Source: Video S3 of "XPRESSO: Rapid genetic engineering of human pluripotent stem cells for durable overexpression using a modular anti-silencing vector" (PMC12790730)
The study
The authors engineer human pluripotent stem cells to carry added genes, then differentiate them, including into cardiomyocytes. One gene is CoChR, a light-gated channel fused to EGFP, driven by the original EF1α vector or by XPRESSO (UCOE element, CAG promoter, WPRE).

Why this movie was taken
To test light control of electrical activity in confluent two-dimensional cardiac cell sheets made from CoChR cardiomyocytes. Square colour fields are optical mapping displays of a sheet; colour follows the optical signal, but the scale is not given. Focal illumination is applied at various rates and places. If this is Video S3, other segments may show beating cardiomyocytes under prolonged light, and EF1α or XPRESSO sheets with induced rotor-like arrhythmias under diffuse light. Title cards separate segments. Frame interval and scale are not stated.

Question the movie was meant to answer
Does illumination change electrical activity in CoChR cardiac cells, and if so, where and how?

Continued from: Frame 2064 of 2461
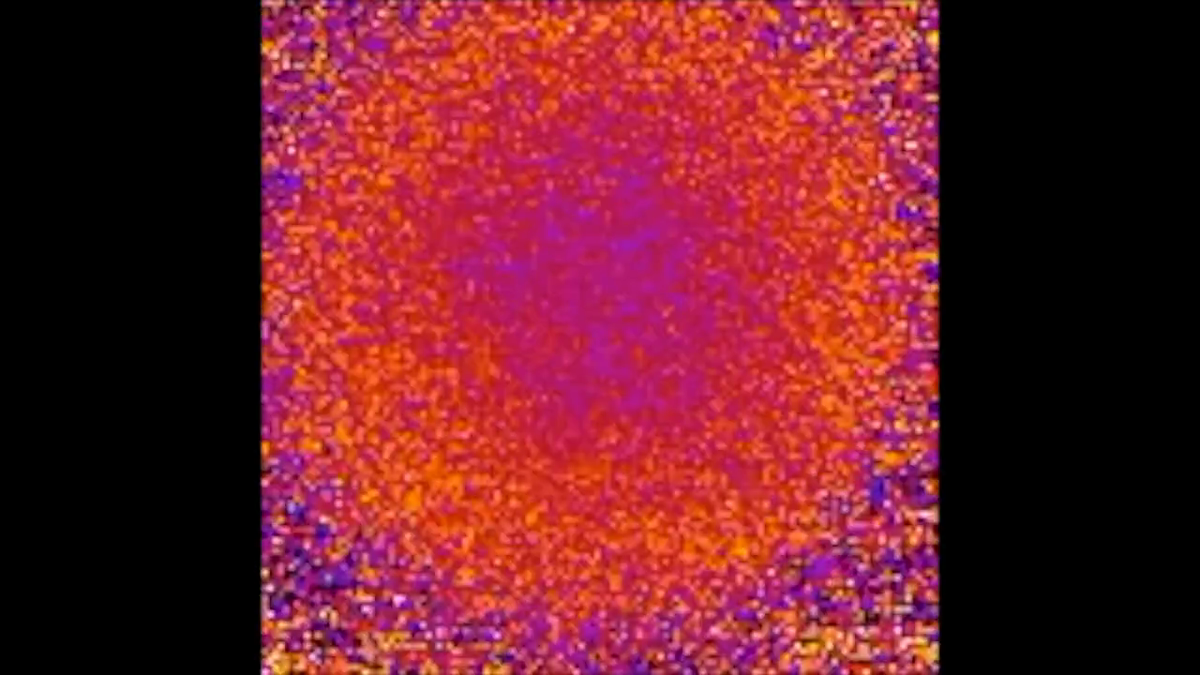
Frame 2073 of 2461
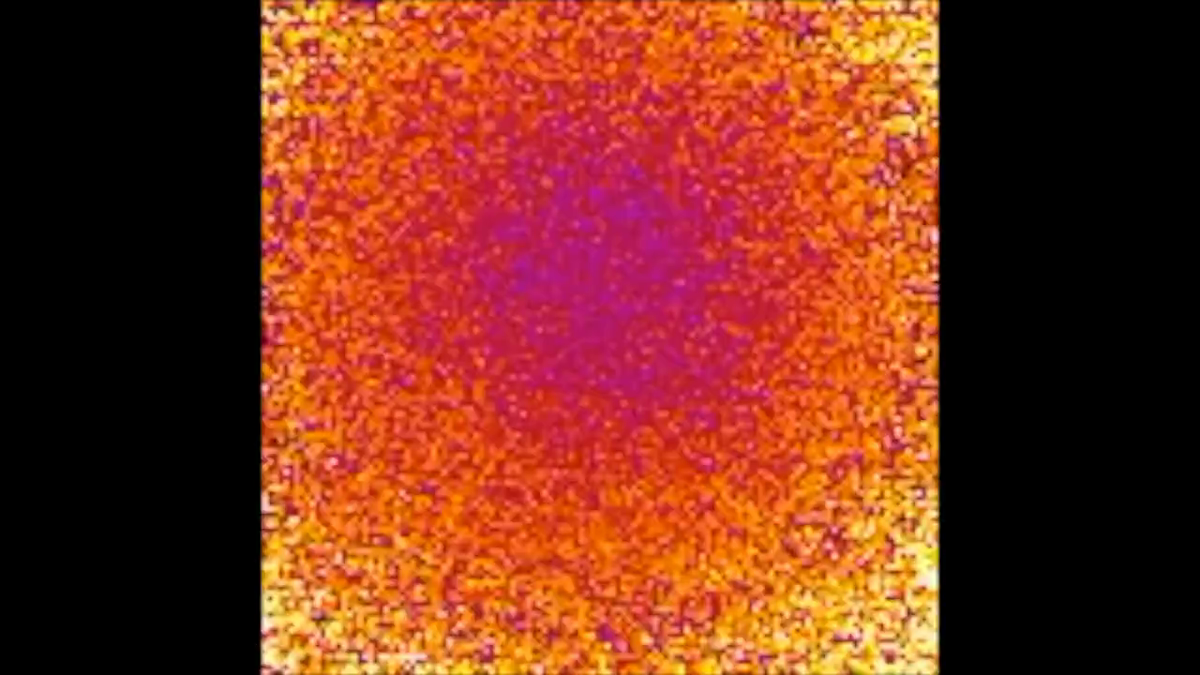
The sheet rests between beats: no lit spot appears on the left, and no front crosses the central cells, whose signal hardly changes. With CoChR closed, potassium currents are probably holding these cells near rest while their sodium and calcium channels recover for the next stimulus.

Only the signal from the outer tissue rises, on all sides and most strongly in the noisy corners. If lowered signal means depolarised, this would have to be the whole rim hyperpolarising at once while well-coupled central cells stay put, which is unlikely. It fits the shared baseline fluctuation seen at 0.5 Hz, and it supports reading the lower central signal as baseline rather than a central focus.

The right side, where recovery came late, launches no second wave, so the left-sided beat probably left no re-entry behind. Capture at 1 Hz still needs another wave from the left.

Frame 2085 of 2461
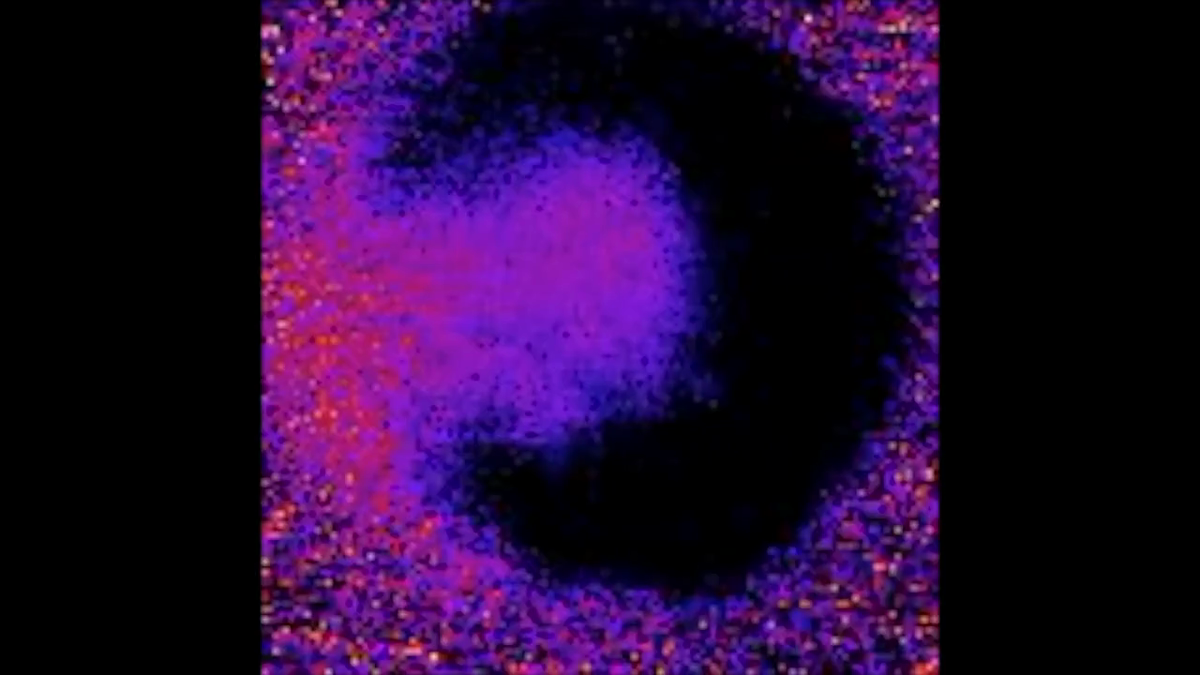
The sheet fires a second action potential from the left, starting from the quiet state just seen. Cells on the left depolarise first behind a smooth, rightward-bulging front while the right is still at rest, and excitation then quickly fills the mapped area. Recovery is slower: the left and centre have repolarised far more than a crescent, open to the left, that remains depolarised.

The wave follows the first left-sided one by about 30 frames, half the spacing of the right-paced beats. That is what doubling the rate from 0.5 to 1 Hz should do, and together with the repeated left origin it strengthens the case that light sets where and when waves start. Still, the lit spot is not seen.

Recovery does not strictly follow activation. Some cells low on the left, already depolarised when the front had yet to pass mid-centre, are still depolarised when the centre has largely recovered. Their action potentials may be longer, perhaps from local differences in potassium or calcium current. However, lower tissue gave a larger signal drop than upper-left and central tissue under right pacing, and here the strongest drops exceed the display range, so part of the difference is probably signal size.

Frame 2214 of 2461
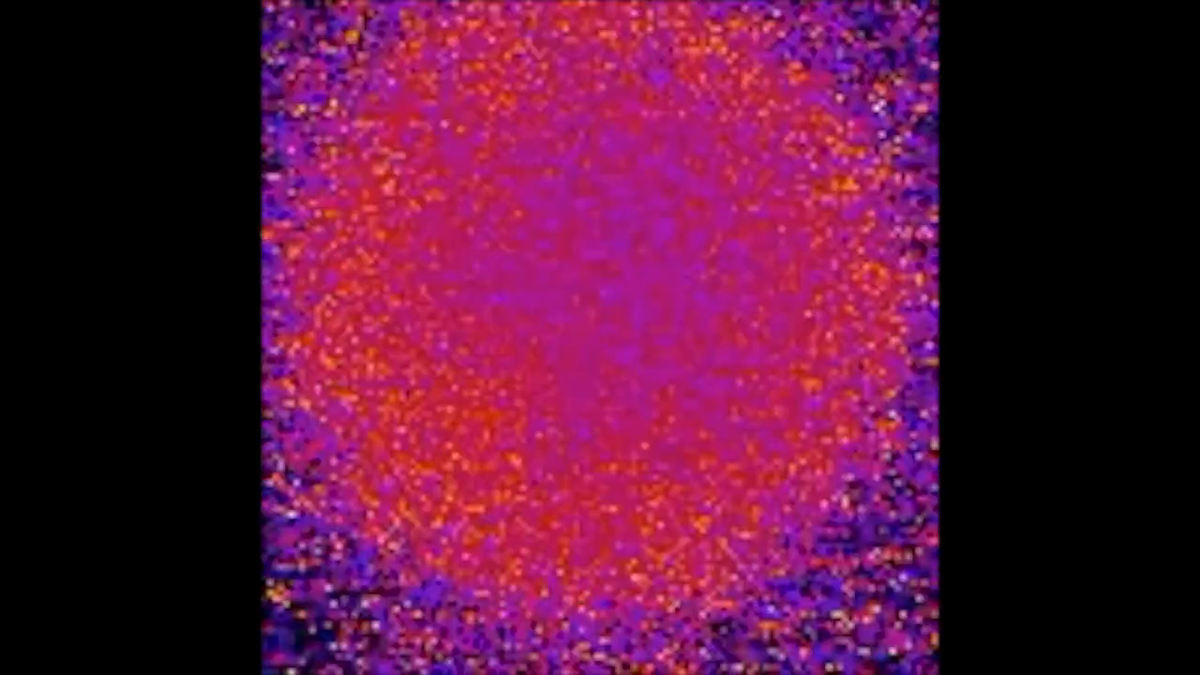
The sheet fires four more action potentials from the left, about 30 frames apart, and in the last one the birth of the wave is visible: a small, round patch near the left edge depolarises while everything around it rests. The patch is about as wide as the stimulus disc was on the right, as expected if a focal pulse lifts the CoChR cells beneath it past threshold together. No stimulus disc is seen on the left, so a spontaneous focus there is not strictly excluded, though its regular timing at the announced rate makes that unlikely.

The depolarised patches seen early in these beats are nested round the same spot, so the origin is stable. From there each wave spreads smoothly through unlit cells, probably by gap-junction current and the cells' own sodium and calcium channels.

Activation is quick; recovery is slower, running from the left through the centre and finishing along the right before the sheet rests. The recovering crescent repeats from beat to beat, its lower arm outlasting the centre although the front crossed it early. That repeatability fits longer action potentials there, but a stably larger dye signal would repeat just as well. No beat is visibly dropped and no re-entry follows.

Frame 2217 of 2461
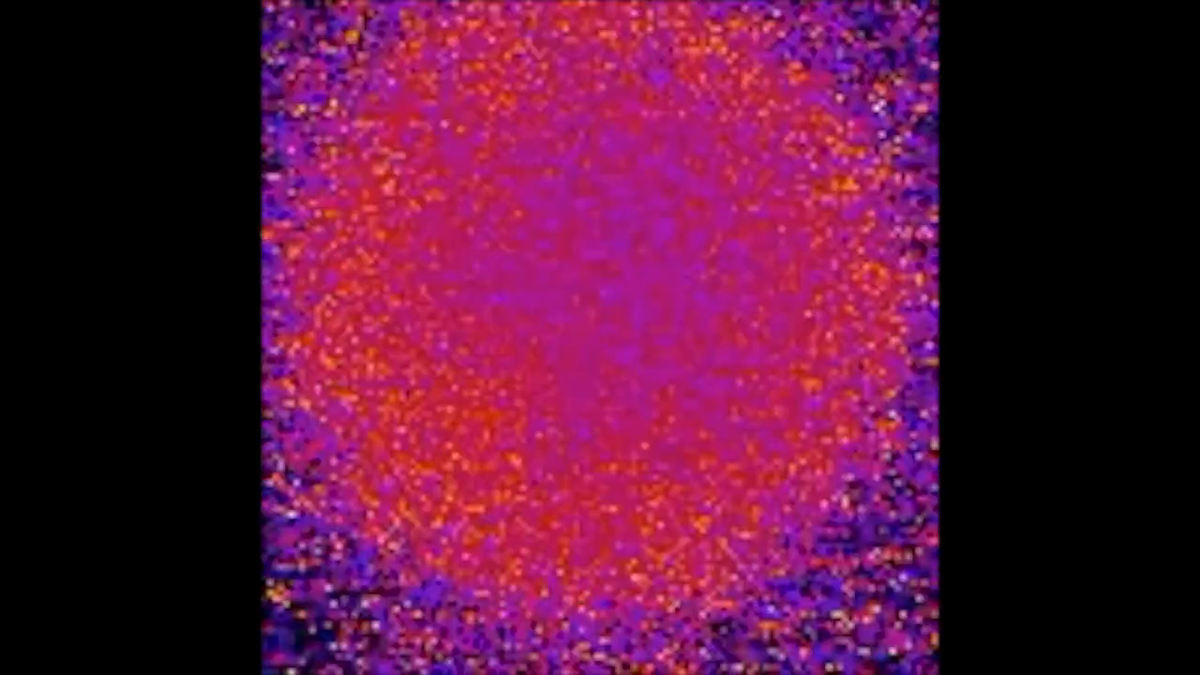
The sheet stays in diastole, and nothing visibly changes over these three frames: no patch of cells depolarises on the left, and no front crosses the centre. The last beat has ended without an immediate extra beat or re-entry. With CoChR probably closed, potassium currents should be holding the cells near rest while their sodium and calcium channels finish recovering.

The slightly lower central signal and higher surrounding signal persist, most clearly low on the left, without spreading. A depolarised centre should either recover or excite its coupled neighbours, so this steadiness again favours uneven baseline over a central focus. The same unevenness is a caution for the longer action potentials I proposed low on the left, since cells there may be displayed from a different resting level. So short a pause says nothing new about 1 Hz capture.

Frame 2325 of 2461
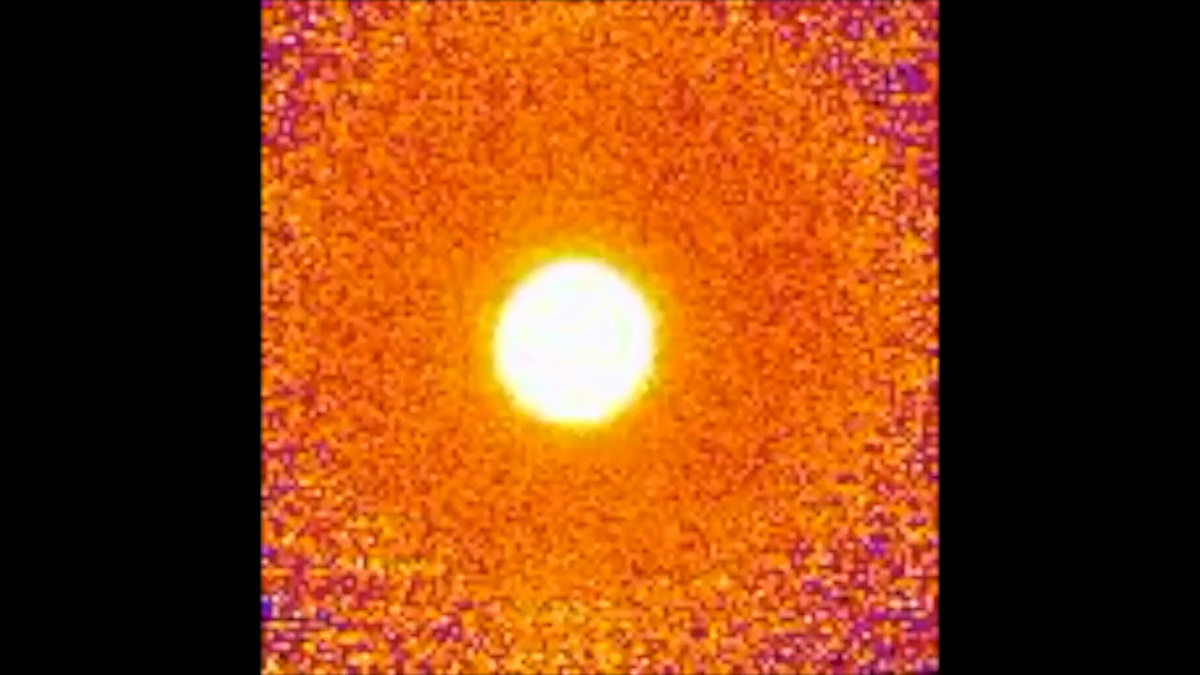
The sheet is caught as light strikes its middle, probably before any action potential has spread. The new segment is announced as centrally paced at 1 Hz, and the saturated disc is stimulus light, hiding the voltage of the lit cells. Beneath it, CoChR should be opening and passing inward current. The narrow bright halo is probably scattered light, because depolarised tissue has given a lowered signal so far, and no lowered ring surrounds the disc yet.

The unlit cells look fairly even and are probably still at rest. Their higher signal than in the last segment more likely reflects stray light or a new display baseline than the whole sheet hyperpolarising.

Central cells face unlit neighbours on every side, all draining current through gap junctions, so the patch must supply enough current to overcome that load. If it succeeds, a ring should expand outward and the rim activate last. That would give a third, light-chosen origin; capture here is not yet shown.

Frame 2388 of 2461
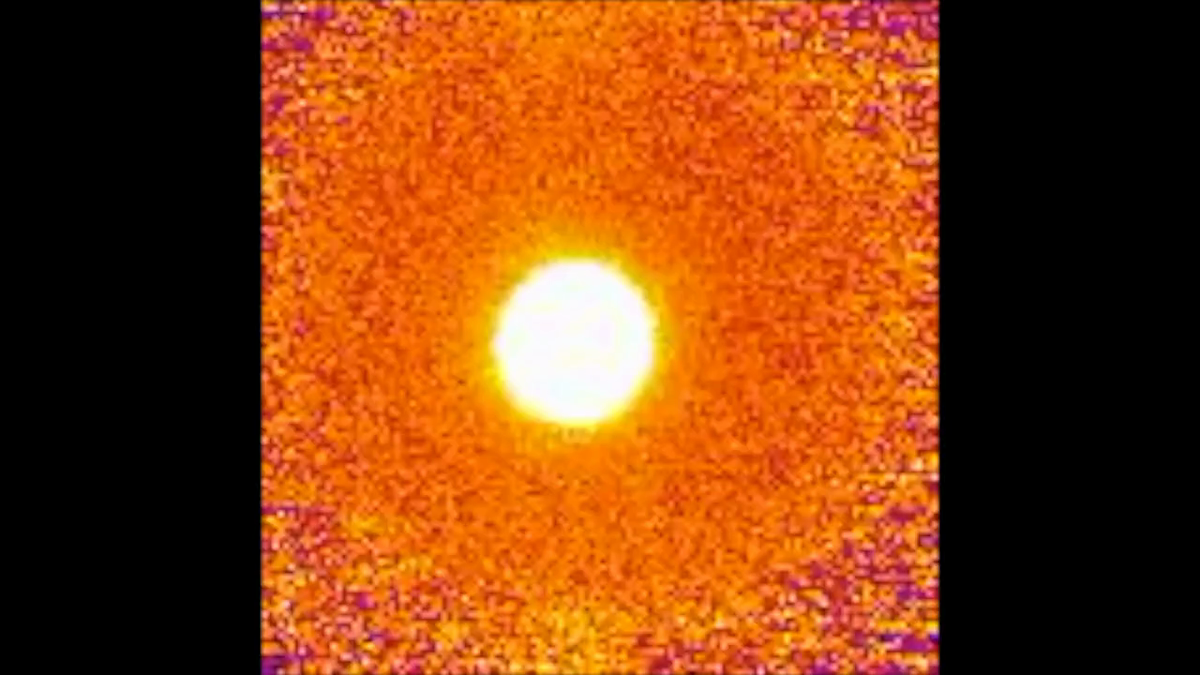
The sheet answers the first two central flashes with one action potential each, rests after both, and meets a third flash as this interval ends. The flashes come about 30 frames apart, the spacing seen during left pacing. When each disc disappears, a broad ring of tissue on every side is already depolarised, leaving only noise beyond it. A wave launched centrally by CoChR current and relayed through gap junctions should do this, since neighbours all round are excited at similar times. The outward spread itself is too fast to be seen.

Recovery is slower and runs from the centre outward, so a ring of depolarised cells finishes last. The ring's contrast is partly optical: central cells also gave a smaller signal drop under right pacing, when the light was elsewhere.

The first beat ends later than the second. Remnants persist on the left and below about 15 frames after the first flash, whereas the tissue is even at that stage after the second. Action potentials commonly shorten once faster pacing sets in, so this may be rate adaptation, though a small timing offset between maps could contribute.

The unlit tissue's signal rises with each flash and falls afterwards, supporting stray light. No re-entry or extra beat appears, and at the current flash no new wave is yet visible.

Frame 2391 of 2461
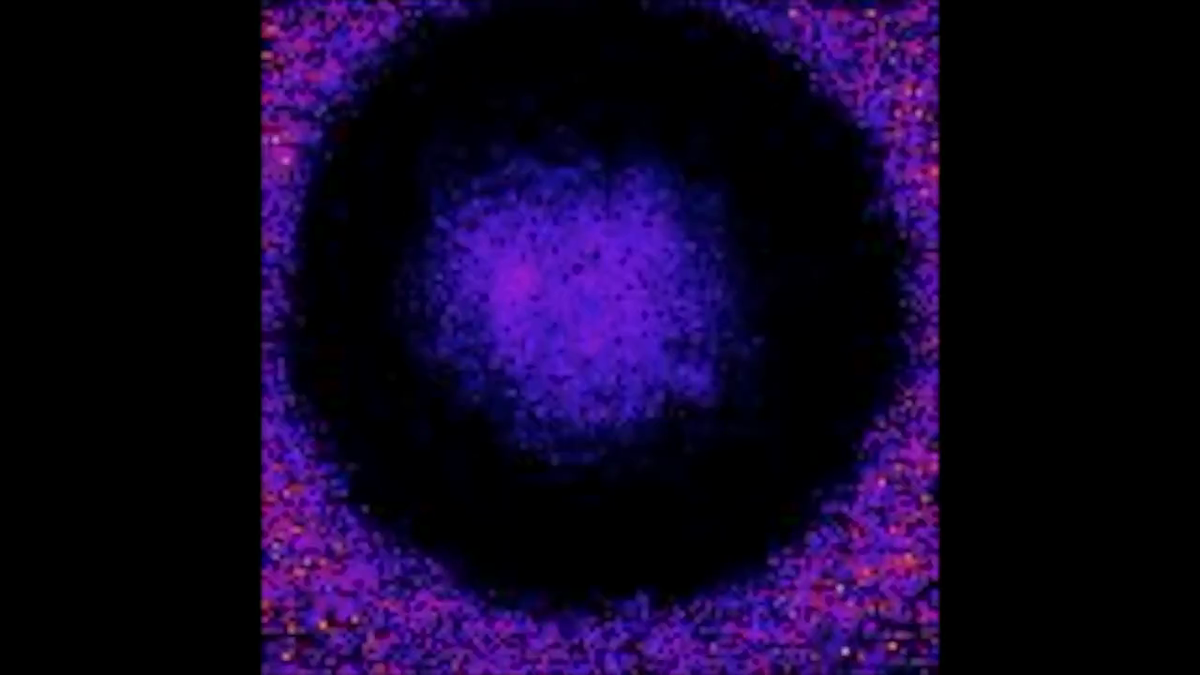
The sheet answers the third central flash with another action potential, so light in the middle has now been followed by one beat three times out of three. When the lit disc disappears, a broad ring of cells around the centre is already depolarised. The noisy corners fall too, as stray light ends, but the ring falls much further, so a baseline change alone cannot explain it.

The central cells show only an intermediate signal. Early repolarisation of the cells that fired first could contribute, but much of this is probably a smaller fractional dye signal in the middle of the sheet: the same area also fell less than its surroundings under right pacing, when those cells had only just fired. Its brightest point, a little left of the middle, was also the least lowered point during left pacing, so the pattern belongs to the tissue or its staining rather than to an afterglow of the stimulus.

Outward conduction again falls between displayed maps, and the ring's outer edge may be the limit of usable signal rather than a wavefront. The pattern is seen too briefly to follow recovery.

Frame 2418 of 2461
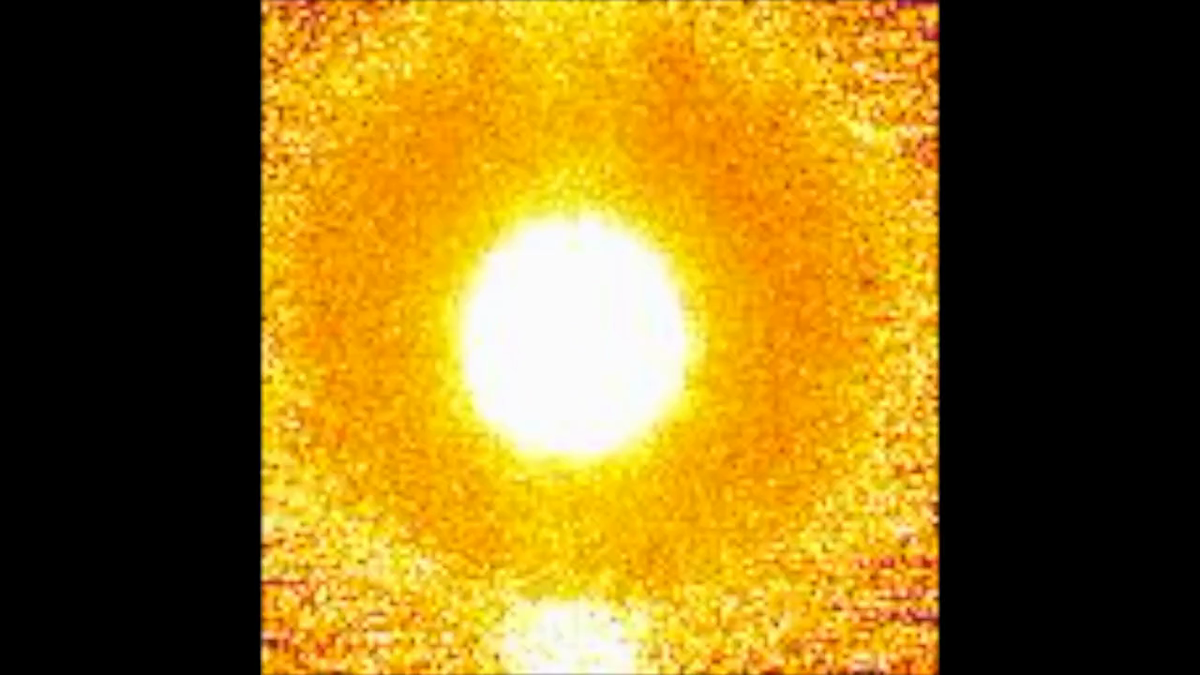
The sheet completes its third centrally paced beat, rests, and meets a fourth flash. Central cells return to the resting signal first while a depolarised ring persists outside them. The ring is strongest below and weakest above. The lower tissue may have longer action potentials, but it also gave the larger signal drop under right pacing, so this unevenness is not clear evidence for them. Potassium currents presumably finish repolarisation, and the signal becomes nearly even, with no sign of re-entry or an extra beat.

Successive flashes are about 30 frames apart. If that spacing is the announced one-second cycle, the sheet has almost fully recovered by about 0.5 seconds after the flash, leaving roughly half the cycle for sodium channels to recover. That fits the 1 Hz following claimed by the authors.

At this flash the disc looks larger and the unlit tissue brighter than before. The fainter ring within that tissue has much the same pattern as at weaker flashes, scaled up about twofold, and never drops below the resting signal, so uneven stray light explains it and it is not evidence of early depolarisation. The small bright patch at the lower edge is probably reflected light. Capture of this flash is not yet shown.

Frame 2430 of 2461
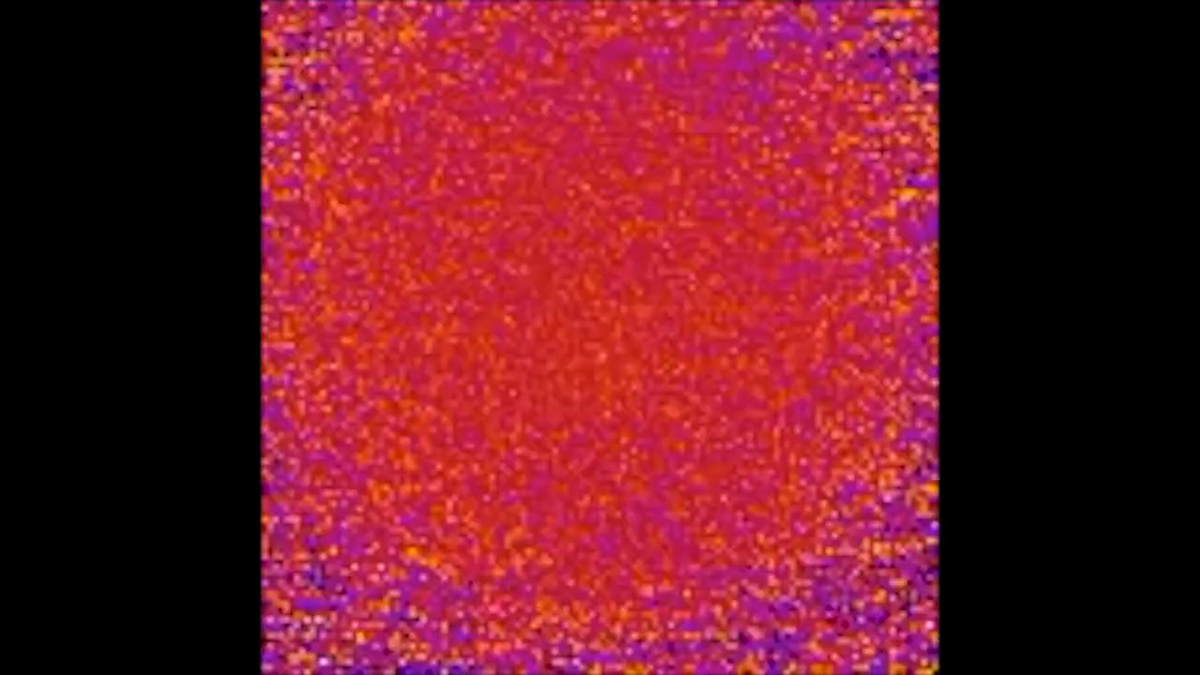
The sheet captures this flash too: light at its centre is followed by one action potential, so all four central flashes so far have each been followed by a beat. As soon as the disc disappears, depolarised tissue already reaches the outer limit of usable signal, and that outer edge then stays in place, so it is probably not a moving wavefront. Activation is therefore fast, whereas repolarisation is slower and visible: central cells, probably excited first by CoChR current, recover while the ring around them stays depolarised, then the whole sheet returns to a nearly even resting signal.

The ring again fades sooner above than below, as in the previous beat. A stable difference in action potential duration would do this, but so would the larger dye signal already seen in the lower tissue, and these maps do not separate the two.

The beat follows its flash at the same 30-frame cycle and with the same course as the previous one. These matching beats support following at the announced 1 Hz, with no dropped beat and no re-entry visible.

